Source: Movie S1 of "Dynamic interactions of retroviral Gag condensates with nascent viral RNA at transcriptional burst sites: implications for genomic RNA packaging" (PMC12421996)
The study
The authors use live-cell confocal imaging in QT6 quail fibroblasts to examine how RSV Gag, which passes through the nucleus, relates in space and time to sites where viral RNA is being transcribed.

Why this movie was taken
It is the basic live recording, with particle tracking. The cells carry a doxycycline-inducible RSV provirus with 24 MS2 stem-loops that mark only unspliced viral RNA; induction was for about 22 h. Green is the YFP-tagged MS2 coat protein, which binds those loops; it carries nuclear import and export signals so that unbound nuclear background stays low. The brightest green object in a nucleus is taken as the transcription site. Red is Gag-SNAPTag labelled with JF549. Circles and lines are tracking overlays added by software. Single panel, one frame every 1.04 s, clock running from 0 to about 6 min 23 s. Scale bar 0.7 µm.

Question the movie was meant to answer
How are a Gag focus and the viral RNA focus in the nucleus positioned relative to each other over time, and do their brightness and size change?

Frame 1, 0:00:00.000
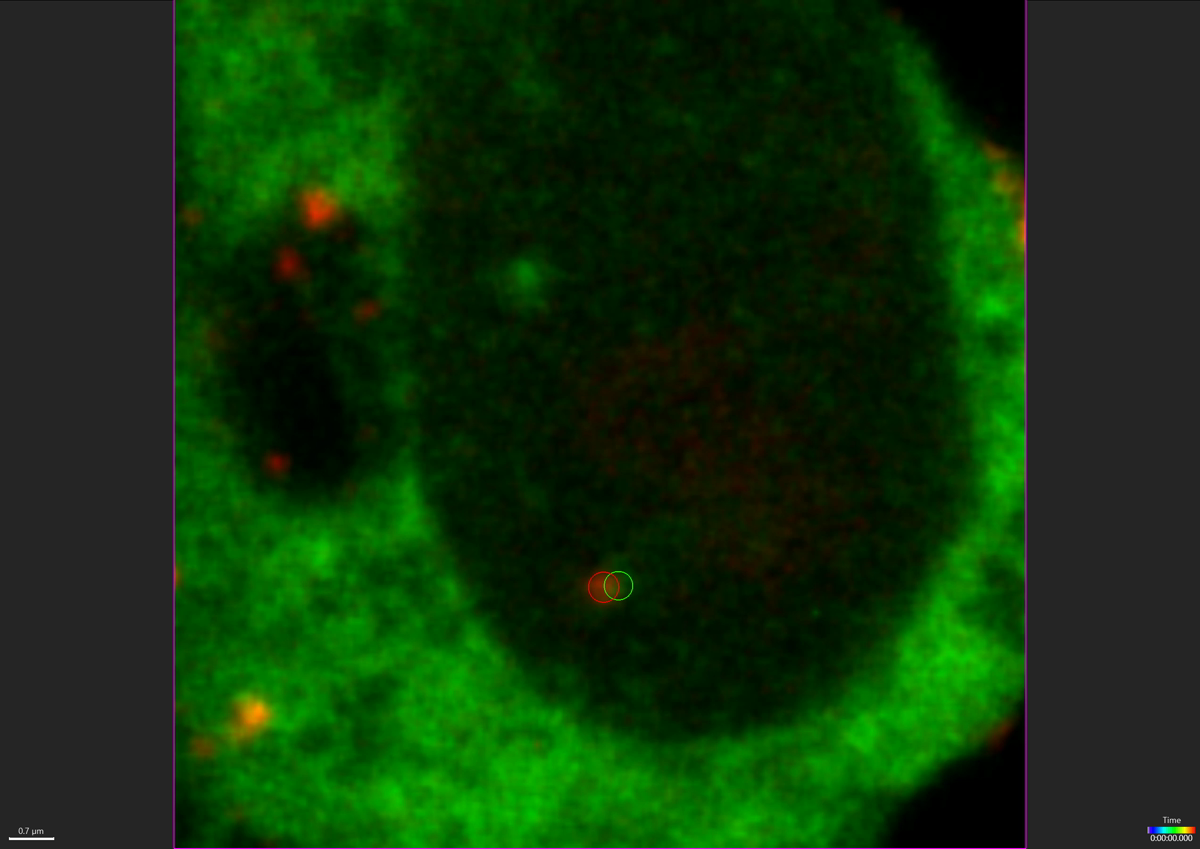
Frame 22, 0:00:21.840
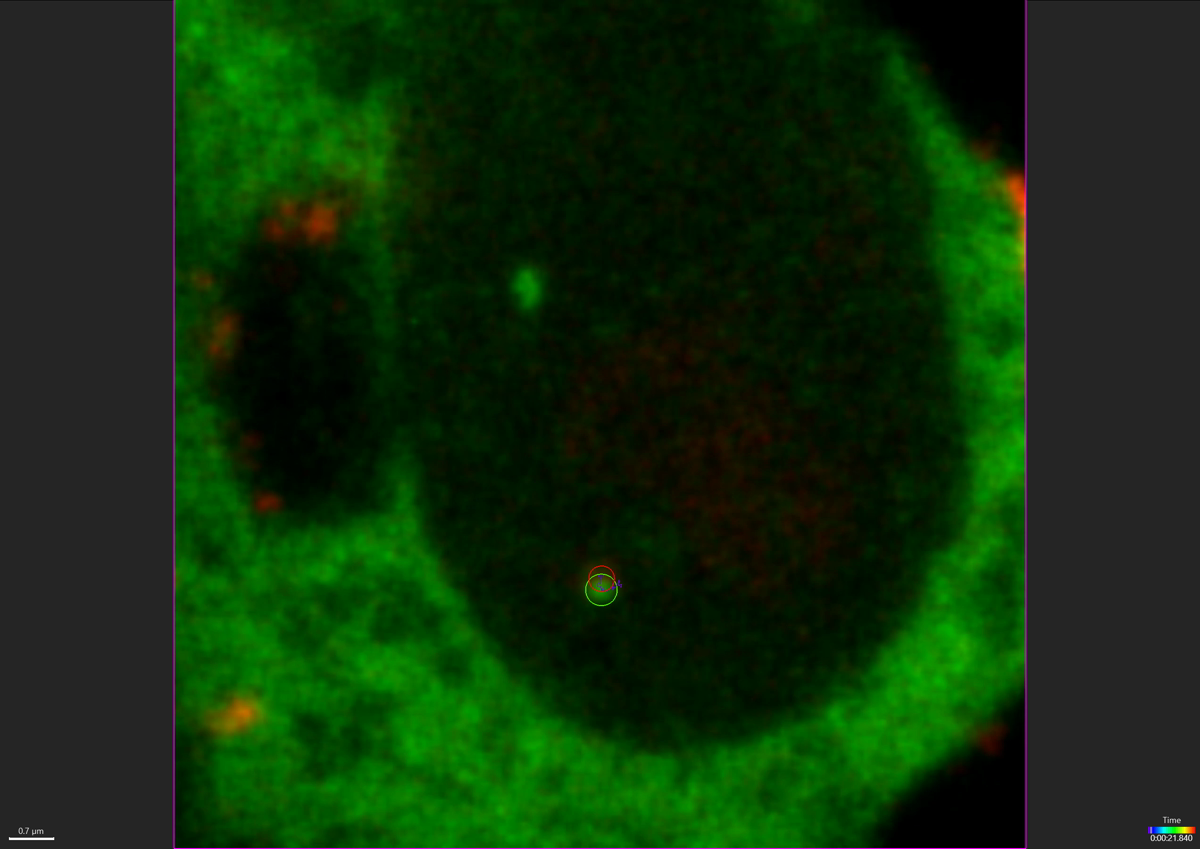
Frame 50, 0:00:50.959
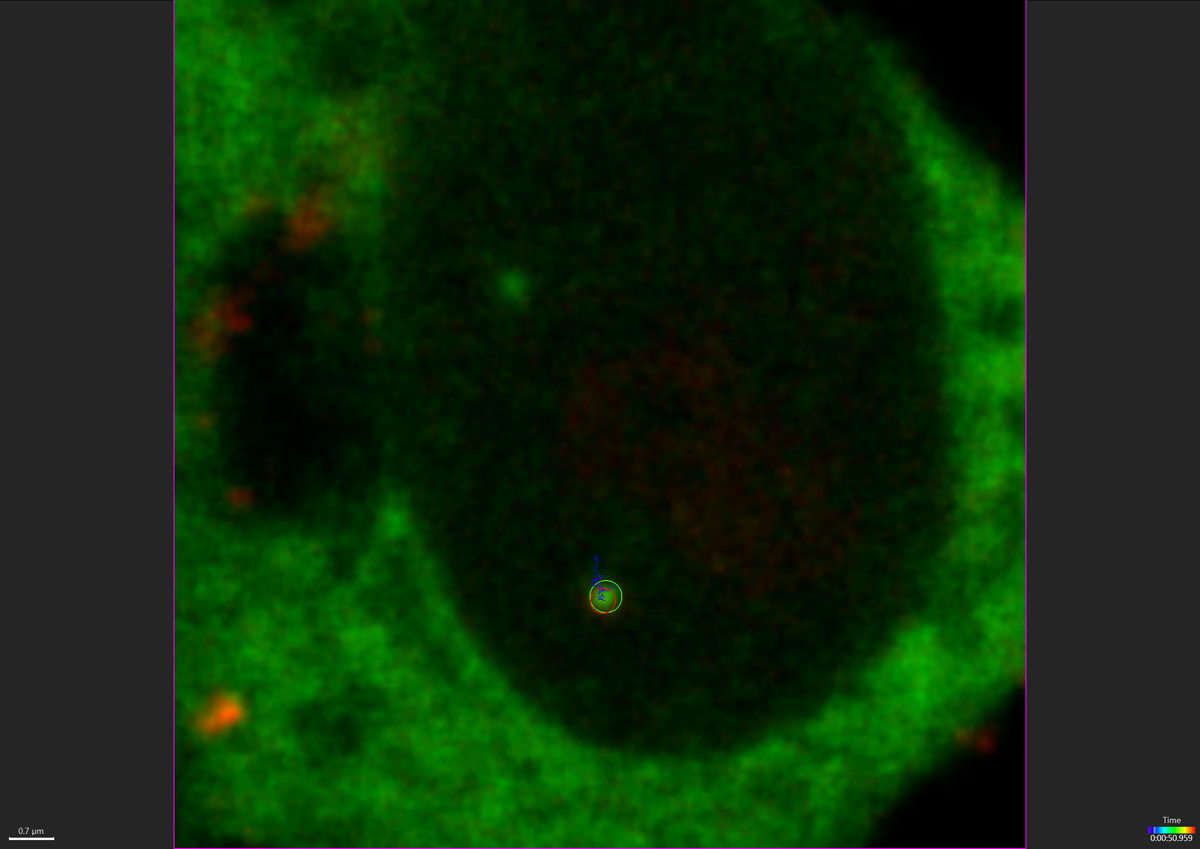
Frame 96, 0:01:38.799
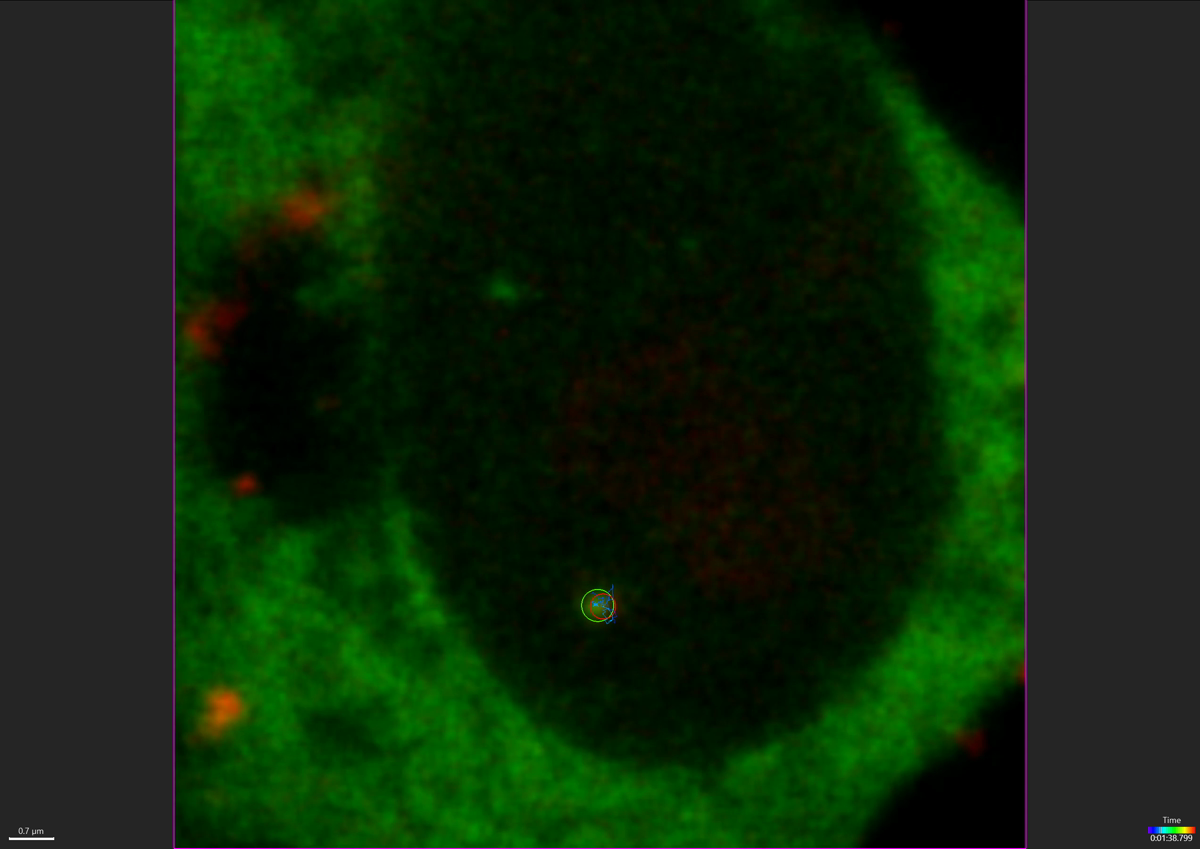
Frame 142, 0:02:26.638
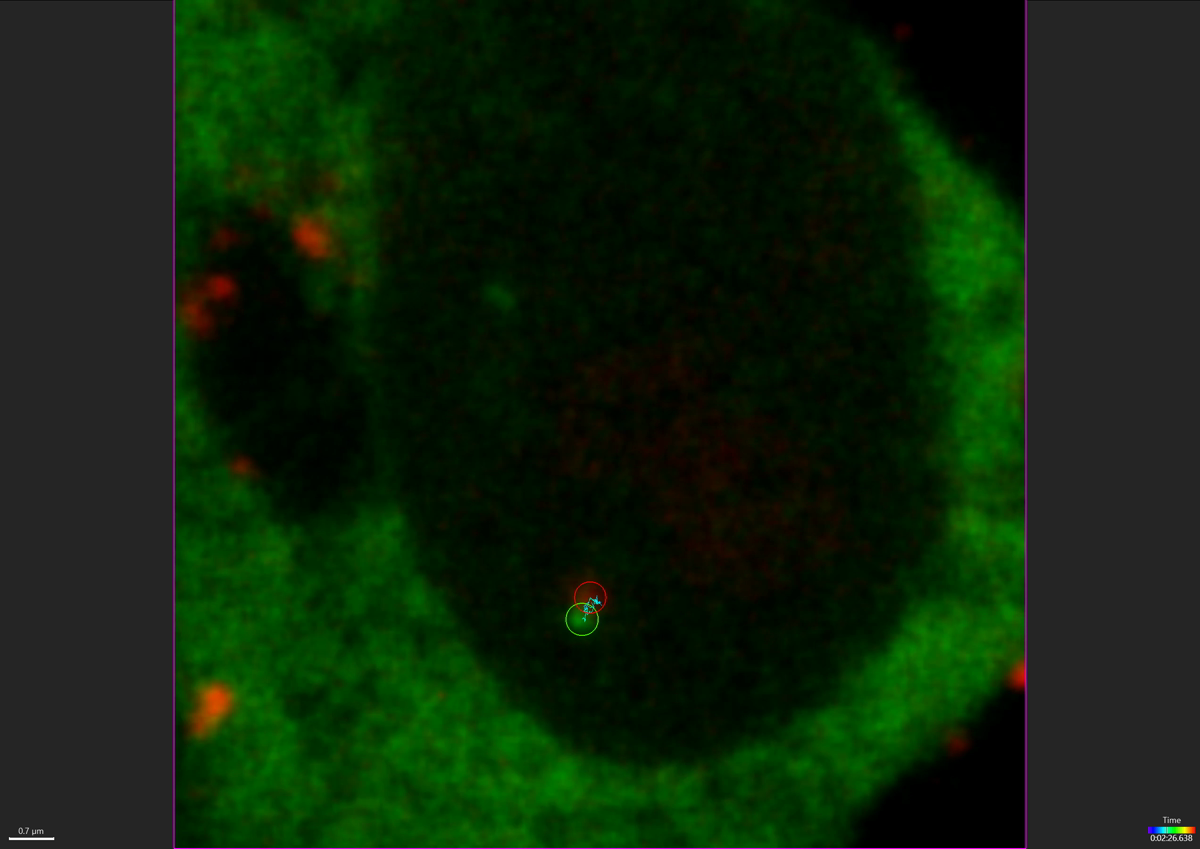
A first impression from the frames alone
One Gag focus repeatedly meets and leaves the same viral RNA site over minutes instead of binding it stably. The frames show overlap or near-overlap (about frames 22-32, 50, 64-116, 234-242) alternating with clear separations (43, 53, 142-211, 274-280), with gaps up to about 0.65 µm. Gag remains within about a micron of its starting place, so this is neither a single chance crossing nor rigid coupling. Established knowledge: chromatin-tethered genes jostle locally and nuclear particles can be caged. Inference: Gag may sample nascent or newly released genomic RNA by weak, reversible contacts, from a separate nearby anchor or within a chromatin cage. Such sampling could allow Gag to load onto RNA over many short visits. Overlap in one plane does not prove contact.

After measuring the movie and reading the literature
Gag repeatedly meets and leaves viral RNA
In one living nucleus a spot of viral Gag protein comes together with and parts from a spot of viral RNA four or five times in about five minutes, which is the headline result of the source paper; the movie cannot show whether these meetings are binding or just two neighbours jostling in the same small space.

Rous sarcoma virus Gag enters the nucleus and may pick up genomic RNA where it is made. The first reader saw one Gag focus meet and leave the same RNA focus repeatedly, and suggested weak sampling, a nearby anchor, or a chromatin cage.

The tests that would settle the cause (three-dimensional distance, a proviral DNA tag, Gag lacking RNA binding) cannot be run on this movie. The cause is therefore untested.

The observation is right for this one cell. The spots visibly merge and part. Software circles and overlay-filtered centroids give centre distances of 0.02 to 0.68 um, 39% of frames at or below 0.25 um, and four or five visits of 3 to 43 s. The trackings disagree after about 235 s, where crops favour the circles; green is barely visible in the first dozen frames. A second cell that I measured, S5, did not repeat it: one visit, 7% of nuclear frames near. Its circles do reproduce the paper's 2.0 um start and contact from 318 s, which supports the method.

It is also the paper's headline, called kissing, with the same cutoff, plotted in Figs 1C, 2B, 3B and 4B and counted in seven plus four cells without nucleoporin mutants.

I did not find, in the passages read, a test against independent motion. I shifted the Gag track in time against the RNA track, in this one cell. Time near, number of visits and longest visit were ordinary (p about 0.4 to 0.5). Gag moves relative to this RNA about as it does relative to an unrelated RNA spot across the nucleus. It does not slow when near, and pooled co-movement is not above chance (r=0.15, p=0.16), unlike simulated rigid binding (about 0.67).

Against this reading: two of four tested visits, frames 62-80 and 228-254, hint at shared motion (uncorrected p 0.014 and 0.030). Added rigid binding is found in 70 to 80% of trials at 90 frames but 0 to 15% at 30, so short contacts would be missed. Gag and RNA brightness are anticorrelated even after detrending (-0.45), which independent motion does not predict. The null takes Gag's place beside the RNA as given.

Recurrent meetings of confined chromatin loci within about 0.25 um are known. My inference is that confinement could suffice for the rhythm seen here (about 50%), with weak contacts possible (about 30%). The result is real but not new; what is added is a caution, from one cell, about what the cycles alone show.

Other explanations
1) Weak reversible Gag-RNA contact (reader's and authors' reading): about 30%. For: visits 62-80 and 228-254, r=0.61 and 0.44 (single-window p=0.014 and 0.030; times four windows, about 0.06 and 0.12); fixed-cell co-localization with nascent RNA (text); physical interaction in the nucleus reported earlier (abstract). Against: the two longest visits show r=-0.10 and -0.04; no slowing when near; dwell no longer than the shifted null. 2) Gag held on a nearby separate anchor (Mediator, CTCF, chromatin), contacts incidental: about 13%; not separable from caging here; the authors propose a first co-condensate with Med26 or CTCF. 3) Axial overlap or focus change as sole cause: about 5%; contributes in any case, since Gag brightens and RNA fades late. 4) Tracking or spectral bleed: <2%; spots separate and rejoin in crops.

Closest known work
PMC12421996 (source, opened): same movie, same claim; no independent-motion null found. PMC7157774 (opened): live single-slice imaging in QT6 nuclei, Gag and viral RNA travelling together across the envelope; no repeated visits to a burst in passages read. PMC7696413 (opened, passages): HIV-1 Gag at viral transcription sites; the authors suggest live super-resolution work for the future. PMC5583259 (opened): nearest for the caged reading; two tagged chromatin loci recurrently meet and part within about 0.25 um, ~2 s times, from confinement; both loci are on one chromosome arm and no viral protein is involved. PMC6534382 (abstract opening only): Sox2 and its enhancer, no evidence of enhanced proximity. Left as new: only the null test on one cell.

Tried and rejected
Phase correlation gave about -30 px x drift, common to both spots, so distances are unaffected. Nuclear-edge drift was unstable and dropped; a linear fit to the second green spot was used. First tracking run failed on memory. Larger steps when far apart came mostly from one fast excursion in frames 36-62. Distance does not covary with detrended Gag or RNA brightness (r=-0.01, 0.09). Gag-RNA brightness anticorrelation is present (raw -0.59, detrended -0.45; display-value peaks from the centroid tracker, frames 15-298), speaks against a purely bleaching trend, and is already in the paper. Nuclear co-movement in S5 is nil (r=0.00).

